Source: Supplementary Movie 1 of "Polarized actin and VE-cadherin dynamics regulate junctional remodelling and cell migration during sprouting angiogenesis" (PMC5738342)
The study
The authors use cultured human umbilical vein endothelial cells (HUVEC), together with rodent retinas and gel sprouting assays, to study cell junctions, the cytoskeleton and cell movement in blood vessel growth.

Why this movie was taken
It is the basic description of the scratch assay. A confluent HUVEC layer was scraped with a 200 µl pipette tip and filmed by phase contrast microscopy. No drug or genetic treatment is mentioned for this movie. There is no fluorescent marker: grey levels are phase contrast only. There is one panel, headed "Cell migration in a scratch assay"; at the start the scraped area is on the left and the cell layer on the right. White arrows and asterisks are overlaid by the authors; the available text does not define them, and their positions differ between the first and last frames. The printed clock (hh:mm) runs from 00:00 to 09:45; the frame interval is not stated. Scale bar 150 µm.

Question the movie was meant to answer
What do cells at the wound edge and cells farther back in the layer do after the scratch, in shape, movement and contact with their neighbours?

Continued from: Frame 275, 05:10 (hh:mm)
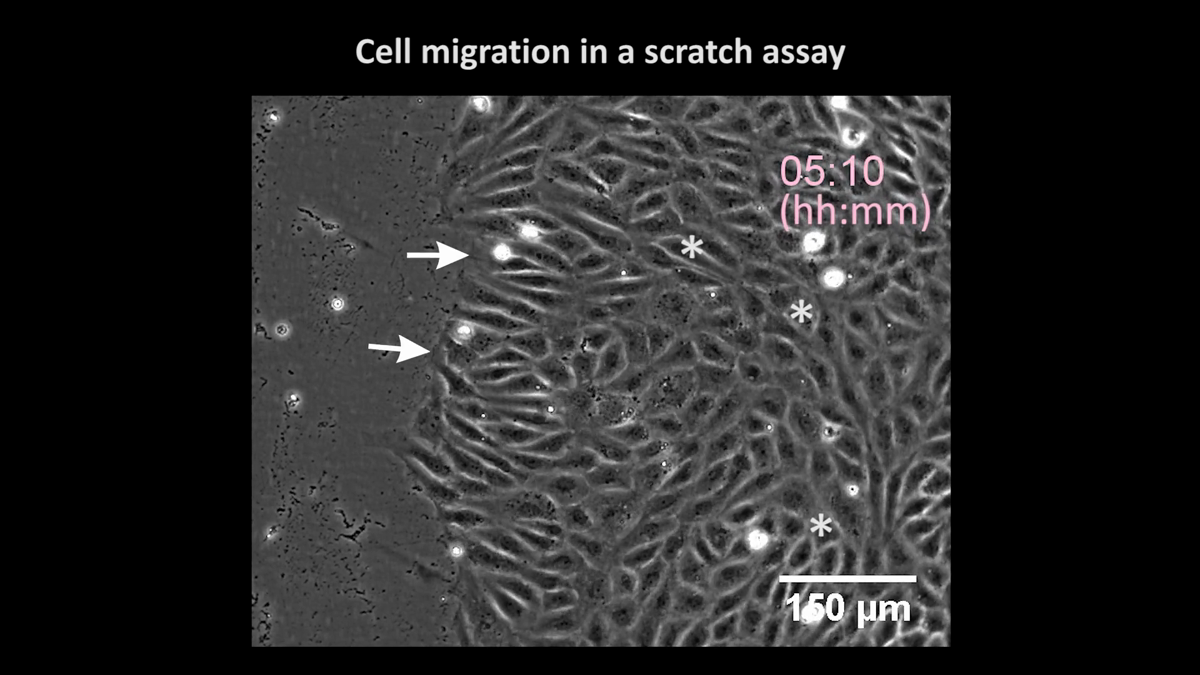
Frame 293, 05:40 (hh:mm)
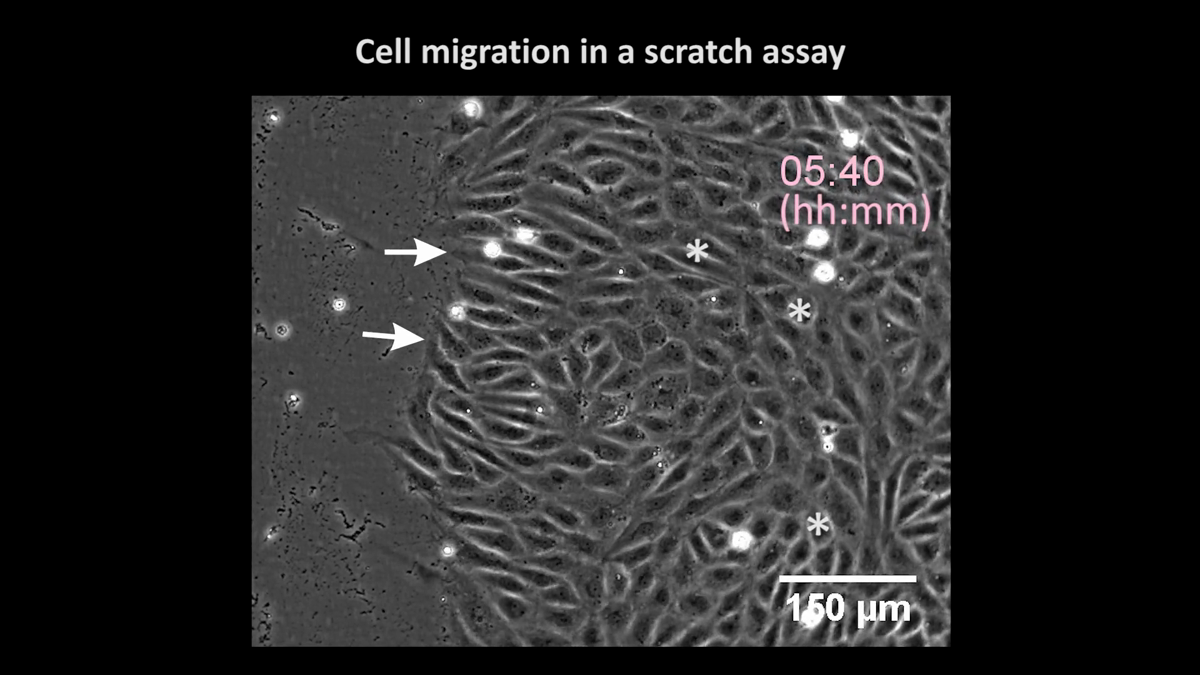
The faster stretch of the front is still at the upper arrow: its edge cells advance about 24 µm in 30 minutes, while the lower arrow-marked position gains only about 7 µm and slides roughly 12 µm along the margin toward it. The granular clump slides about 20 µm the same way. Just below, edge cells bend along the border instead of pointing straight out, so traction or neighbour pull there is probably now oblique. Farther down, a tapered edge cell holds a long, thin process out ahead of its neighbours.

Support from behind remains uneven. Two particles on followers below the lower arrow move about 12–16 µm woundward, more than that leader, whereas one well behind the upper arrow moves only about 3 µm. Cells between must stretch or rearrange, and they do so without clear gaps, consistent with remodelling junctions.

Deep in the sheet, the loose round body seen earlier travels about 55 µm, mostly in the last 15 minutes, and stops against the shrunken remains of the cell that rounded first. Its speed, several times that of the cells beneath, says nothing about their movement. The round edge cell remains undivided.

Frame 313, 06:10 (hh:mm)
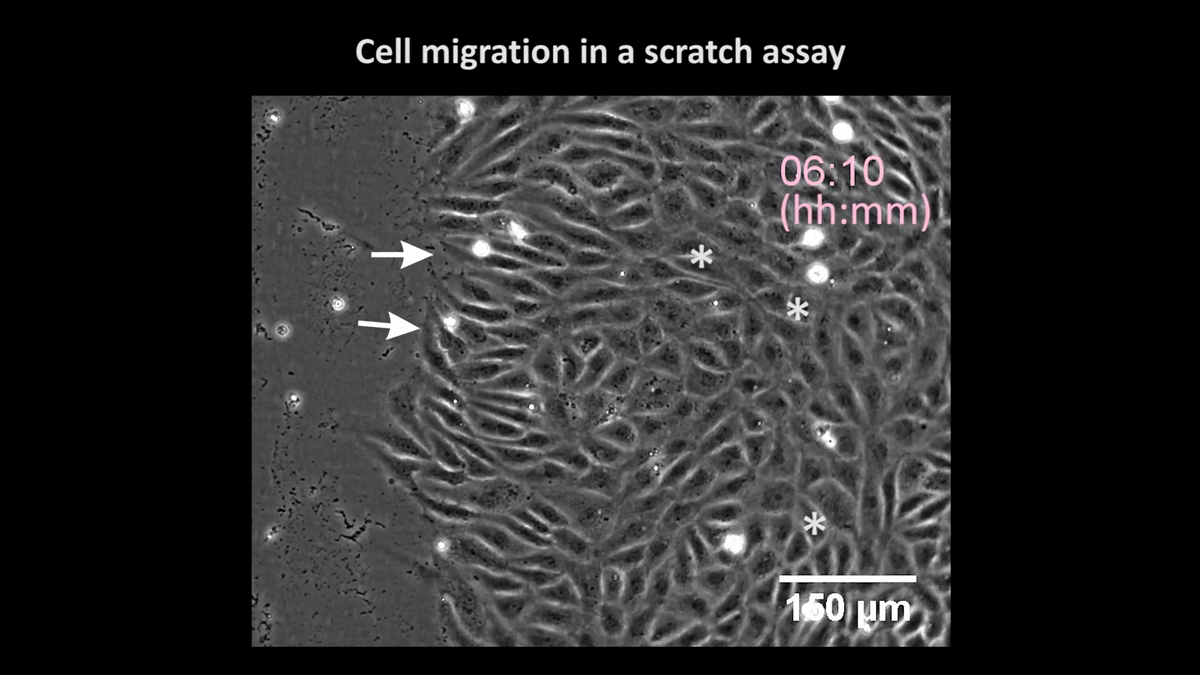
Leading cells keep crawling into the wound, but the sheet is deforming rather than moving as a block. The upper arrow-marked position advances about 14 µm in 30 minutes, and tapered cells below the lower arrow push on by roughly 20 µm, probably by lamellipodial traction. A riding particle well behind the upper arrow makes no headway, and cells beneath the uppermost asterisk slide a few micrometres along the wound instead. Cells between must lengthen or rearrange, and they do so without a clear gap, so junctions probably remodel while holding.

The lower arrow-marked cell gains only about 5 µm but slides some 13 µm along the border, pointing a thin tip past the granular clump, which now moves the opposite way. My idea that one shared pull carried both sideways is therefore weakened; active crawling or local shear between neighbours fits better.

Behind this stretch, cells remain polygonal around a rosette-like cluster. Alignment toward the wound is strongest in the first 100 µm but now extends, more weakly, to about 200 µm back, so shape change is spreading inward unevenly. The round edge cell is carried about 12 µm forward, undivided.

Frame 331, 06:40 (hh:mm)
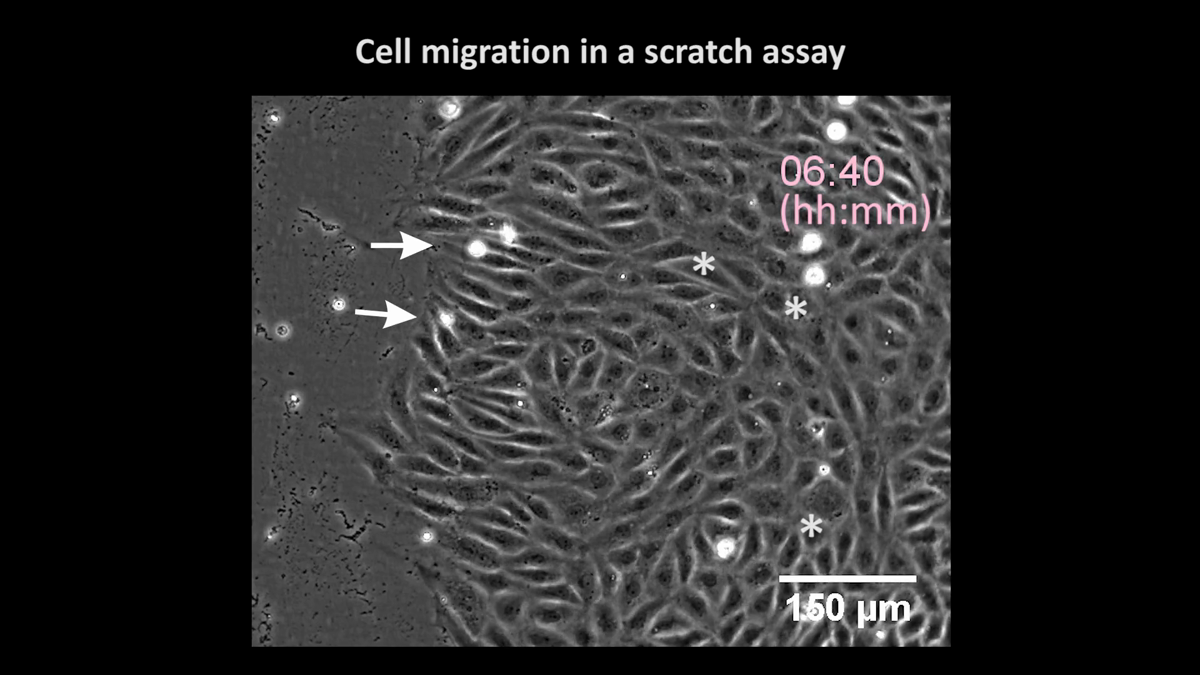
The edge cells have handed the lead over again. Tapered cells at the lower margin push roughly 25–30 µm into the wound in 30 minutes, probably on lamellipodia, and a round body carried at that margin moves about 16 µm. The upper arrow-marked stretch, which led an hour ago, now gains almost nothing forward, and both arrow-marked positions shift about 9–11 µm along the border. Leadership thus looks like a passing local balance of protrusion, adhesion and neighbour pull, not a fixed cell identity.

Follower motion differs in the same way: a riding particle behind the lower front moves about 13 µm woundward, while one well behind the upper arrow stays put, as does the rosette of polygonal cells. Between them, narrow cells fan toward one point just behind the margin, suggesting concentrated tension there, and no clear gap opens.

Deep in the sheet, the loose round body parts from the shrunken cell remains it had been resting against, around 06:30–06:35, and moves off intact. The apparent double body was thus two separate objects, and nothing here is a division or a cell breaking up. The round edge cell remains undivided.

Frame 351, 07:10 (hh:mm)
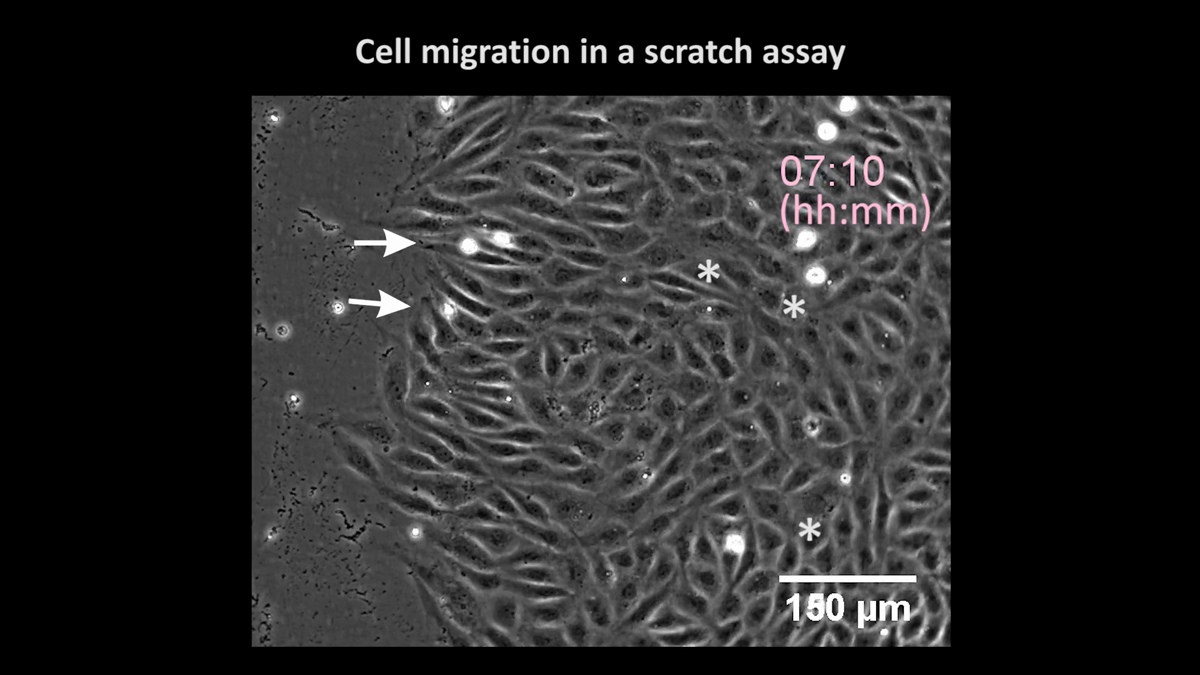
The leading cells shift the advance again. The upper arrow-marked stretch, almost stalled before, gains about 17–19 µm in 30 minutes and the undivided round cell there is carried about 10 µm, while tapered cells at the lower margin still move roughly 10–20 µm. Such a quick recovery supports reversible local changes in protrusion, adhesion or neighbour pull rather than a fixed leader state.

At the lower arrow, the cell gains only about 7 µm but slides some 12 µm along the border. The granular clump first slips back, then turns and moves the same way, so it probably reports changing local shear rather than steady pull. Slender neighbours tilt toward this stretch, and just below, a sharp bright border forms where fanned cells meet an edge cell curved along the margin, perhaps a thickened, strained contact; a small gap is not excluded.

A particle behind the lower front moves about 12 µm woundward, but one behind the upper arrow stays put and cells beneath the uppermost asterisk slide about 6 µm along the wound, so cells between must keep stretching or rearranging.

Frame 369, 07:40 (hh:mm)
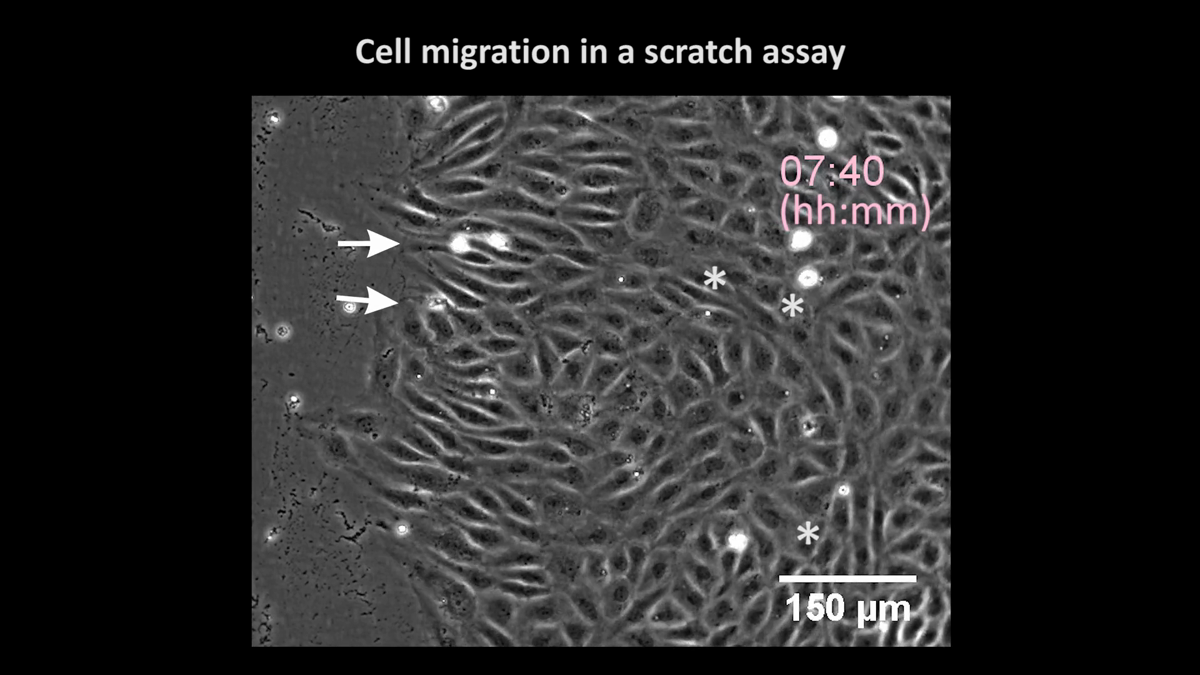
The edge cells around the arrows now move forward together, and the sideways shear at the lower arrow eases. The upper arrow-marked position gains about 18 µm in 30 minutes and the lower about 14 µm, with only some 4 µm of slide along the border. The granular clump travels about 14 µm woundward with the lower position. Just below, cells that were slender and bent along the margin shorten and broaden into polygonal shapes, mostly by 07:25, so stretching or lateral squeezing there has probably relaxed. The sharp bright border nearby softens without opening, favouring a strained contact over a gap.

Followers have now speeded up well behind the front: cells 50–200 µm back average about 18–19 µm/h woundward and those 200–250 µm back about 16, more than twice that deep rate in the first two hours. Tapered cells at the lower margin keep crawling, by roughly 20 µm. Only patches lag, such as a particle well behind the upper arrow, which moves about 4 µm, and cells beneath the uppermost asterisk, which barely advance. Recruitment is thus broad but uneven, with junctions apparently remodelling to keep the sheet continuous. The round edge cell, still undivided, is carried about 8 µm.

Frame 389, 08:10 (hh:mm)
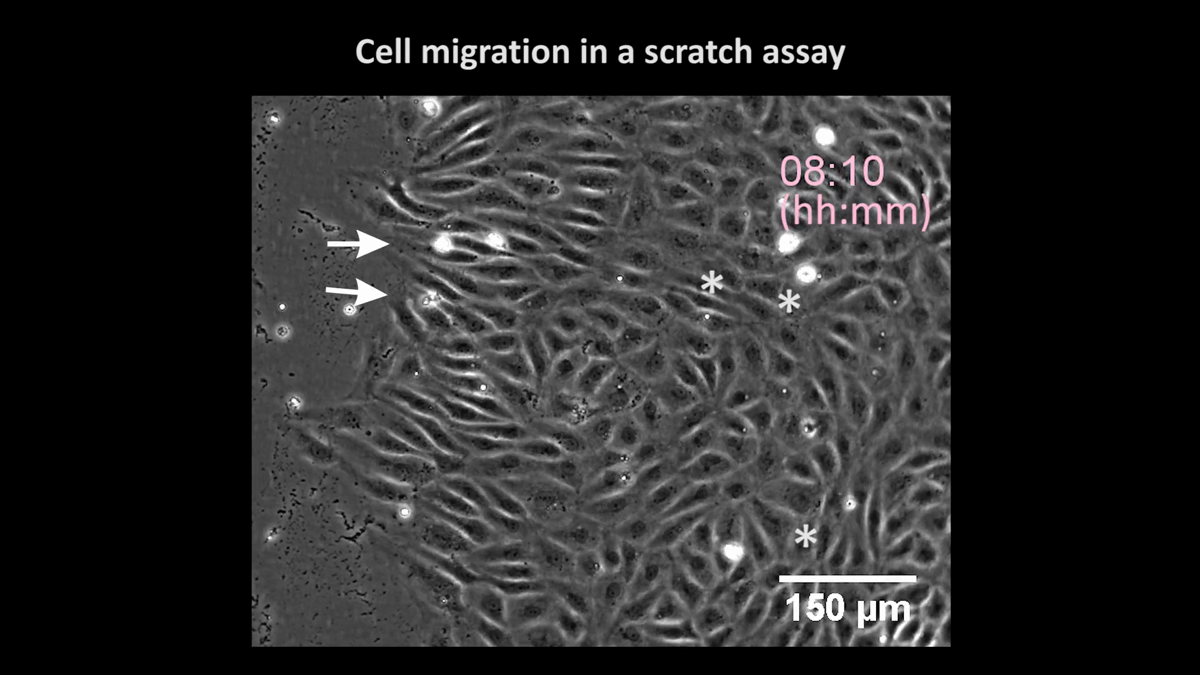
The edge cells keep crawling forward, but the calm at the lower arrow ends and its neighbours are strained again. Just below it, cells that had become polygonal narrow back into oblique spindles. The lower arrow-marked position gains about 11 µm and slides some 10 µm along the border, so the earlier relaxation was brief. A cell curved along the margin beside them flattens into a faint, broad shape, probably spreading on a lamellipodium. At the lower margin, a leading cell body moves about 24 µm.

At the upper arrow, the undivided round cell is carried about 19 µm, while the bright body behind it stays nearly still. Their spacing grows by roughly that amount, so the cells between must lengthen or slide past each other; no clear gap opens. Farther back, a large oval cell becomes angular and wedge-shaped, perhaps as neighbours pull or squeeze it.

Followers keep up their faster pace: behind the lower front they move about 11 µm in 30 minutes, and cells 200–250 µm back still average about 16 µm/h. A particle well behind the upper arrow stays put and cells at the asterisks move only a few micrometres, so recruitment now reaches deep but remains uneven.

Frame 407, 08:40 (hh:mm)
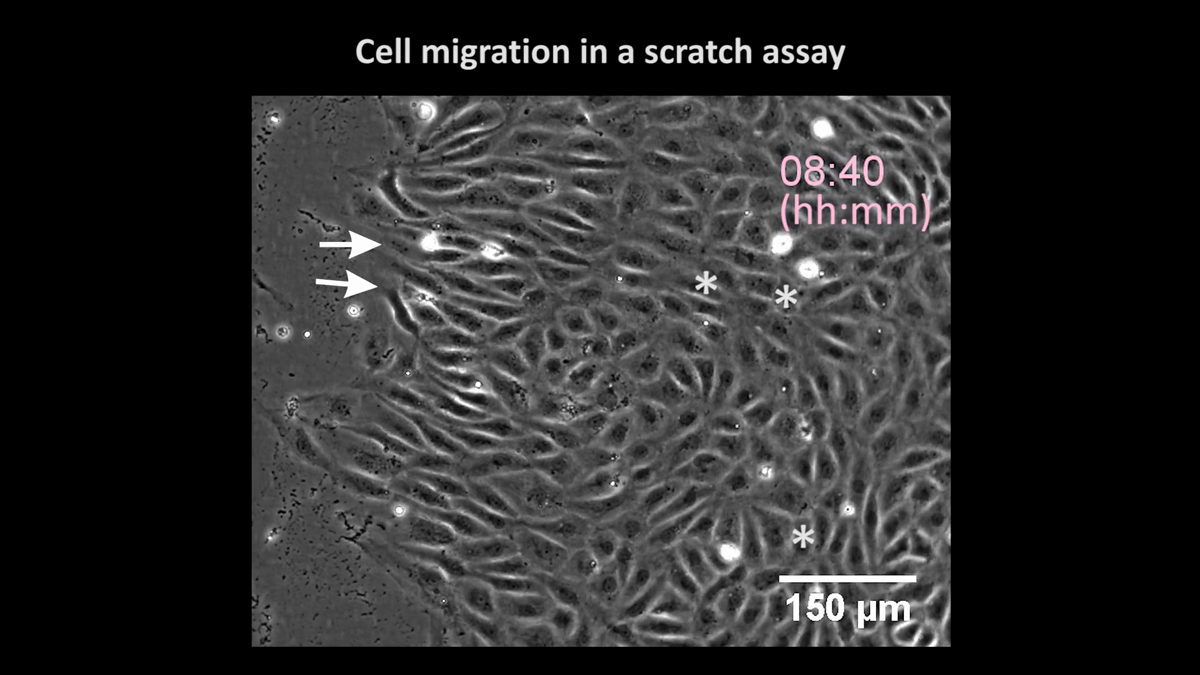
Edge cells around the arrows keep crawling into the wound while some of their neighbours at the border contract. The upper arrow-marked position gains about 9 µm and the lower about 12 µm, again sliding some 8–10 µm along the margin. Just below the lower arrow, and at the border above the upper one, a cell becomes a dark, thick spindle lying obliquely to the advance. This is probably rear retraction or actomyosin shortening, with lost spreading or squeezing by neighbours also possible. The broad, faint cell farther down becomes compact, so its inferred lamellipodial spreading was short-lived. Lower leading cells gain roughly 10–20 µm, and no clear gap opens.

The undivided round cell moves about 13 µm forward, whereas the bright body behind it shifts mostly sideways and loses size. Followers differ by region: those behind the lower margin advance about 10 µm in 30 minutes, those behind the arrows about half that.

Deep over the sheet, a bright body, apparently the same one throughout, travels hundreds of micrometres after 08:20, far faster than crawling. It is probably a loose, drifting cell, so it says nothing about flow in the sheet beneath.

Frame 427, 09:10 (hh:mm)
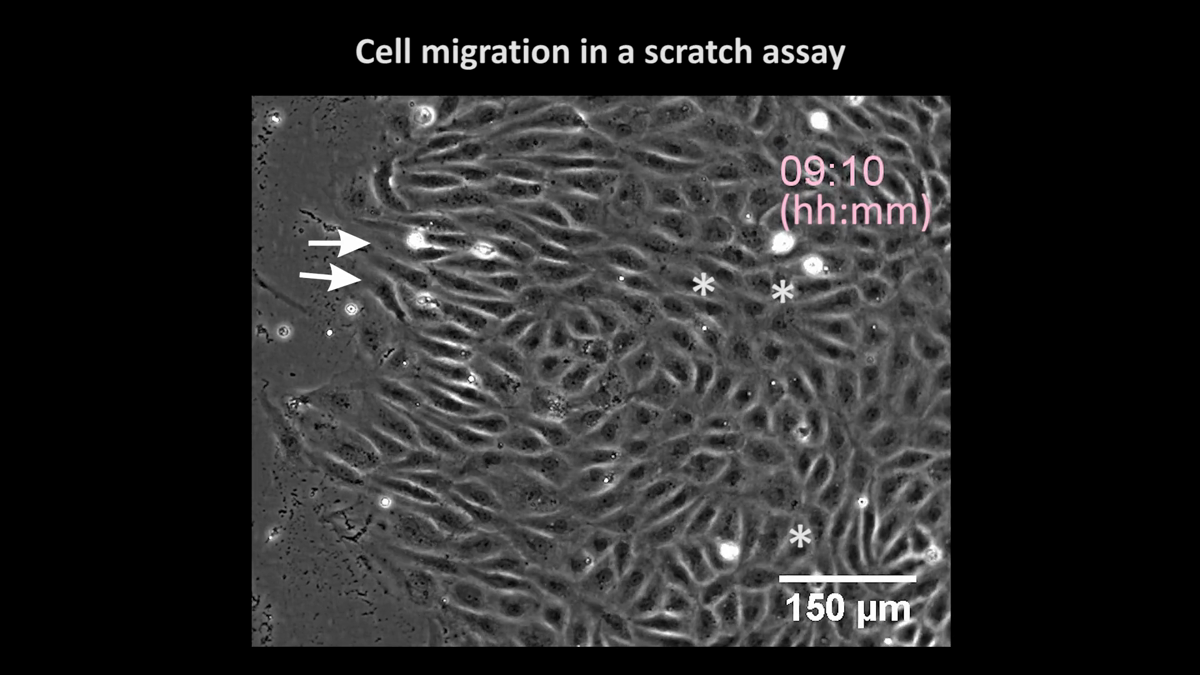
The edge cells keep crawling into the wound, with the faster stretch now at the lower arrow. That position gains about 18 µm in 30 minutes, the upper about 12 µm. The dark spindle beside it moves forward with the lower position and partly broadens by 09:10, so its earlier contraction probably eases rather than ending in detachment. The spindle above the upper arrow also advances but stays dark and bent along the border.

The granular clump meanwhile hardly moves as these cells pass it, so this material is only loosely coupled to the leaders, or sits on a slower cell. The undivided round cell advances about 16 µm and the bright body behind it about 9 µm, so cells between them again stretch or slide, without a clear gap.

Followers behind the lower margin, including a granular patch below the rosette, move about 8–12 µm woundward, faster than those behind the arrows, which cover about 5 µm. A particle well behind the upper arrow stays put and the asterisks shift at most about 7 µm, so recruitment is deep in places but still uneven.

The fast-drifting body leaves the field, supporting a loose cell.

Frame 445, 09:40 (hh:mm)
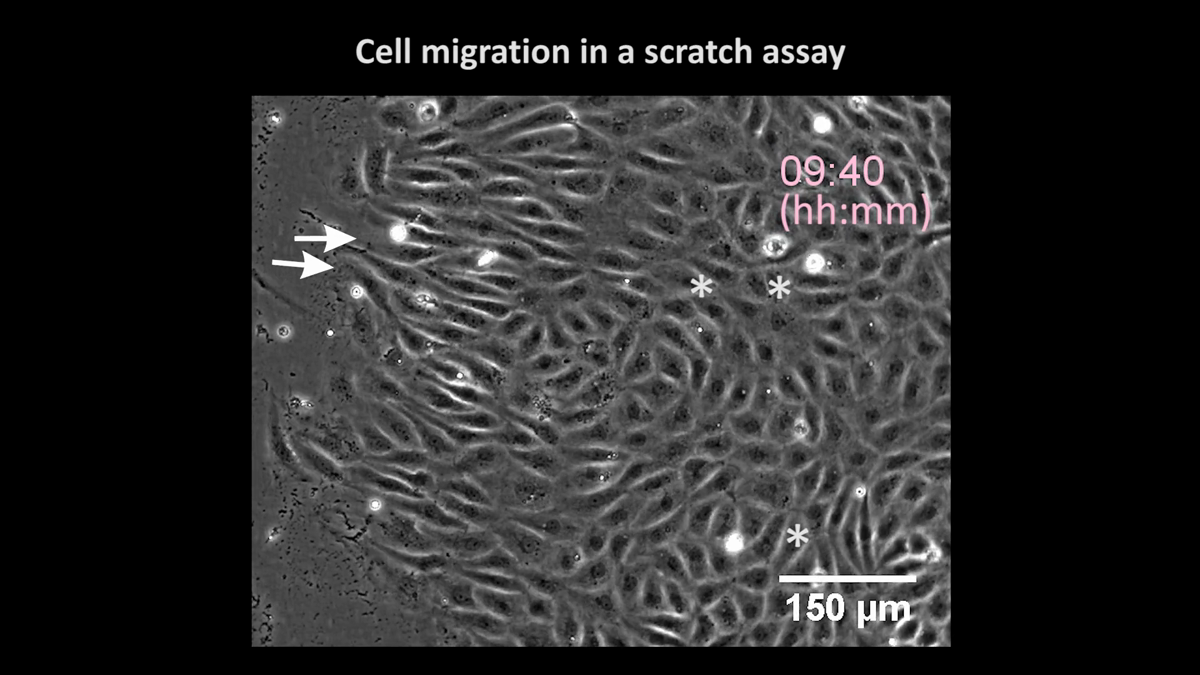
The edge cell at the lower arrow makes one of its larger advances, about 29 µm in 30 minutes with some 14 µm of slide along the border, while the upper arrow-marked position gains about 13–15 µm. Its dark spindle neighbour lengthens and pales as it advances, and the bent cell above the upper arrow broadens and loses its dark core. Both contractions were therefore reversible, probably phases of a traction and respreading cycle. A round body on the cleared substrate shifts toward the lower leader as that cell reaches it, perhaps pulled by its lamellipodium.

The undivided round cell moves about 18 µm, but the bright body behind it slips a few micrometres back and about 10 µm along the border, and the granular clump hardly moves, so cells between stretch or slide, with no clear gap.

Followers below the clump and the granular patch below the rosette move about 9–13 µm woundward, and cells 200–250 µm back average about 16 µm/h. The particle well behind the upper arrow slips back slightly and the asterisks shift only 3–6 µm, so recruitment is deep but uneven to the end.

Near the upper asterisks, a round cell abruptly loses brightness around 09:35, without evident daughters, suggesting death more than division.

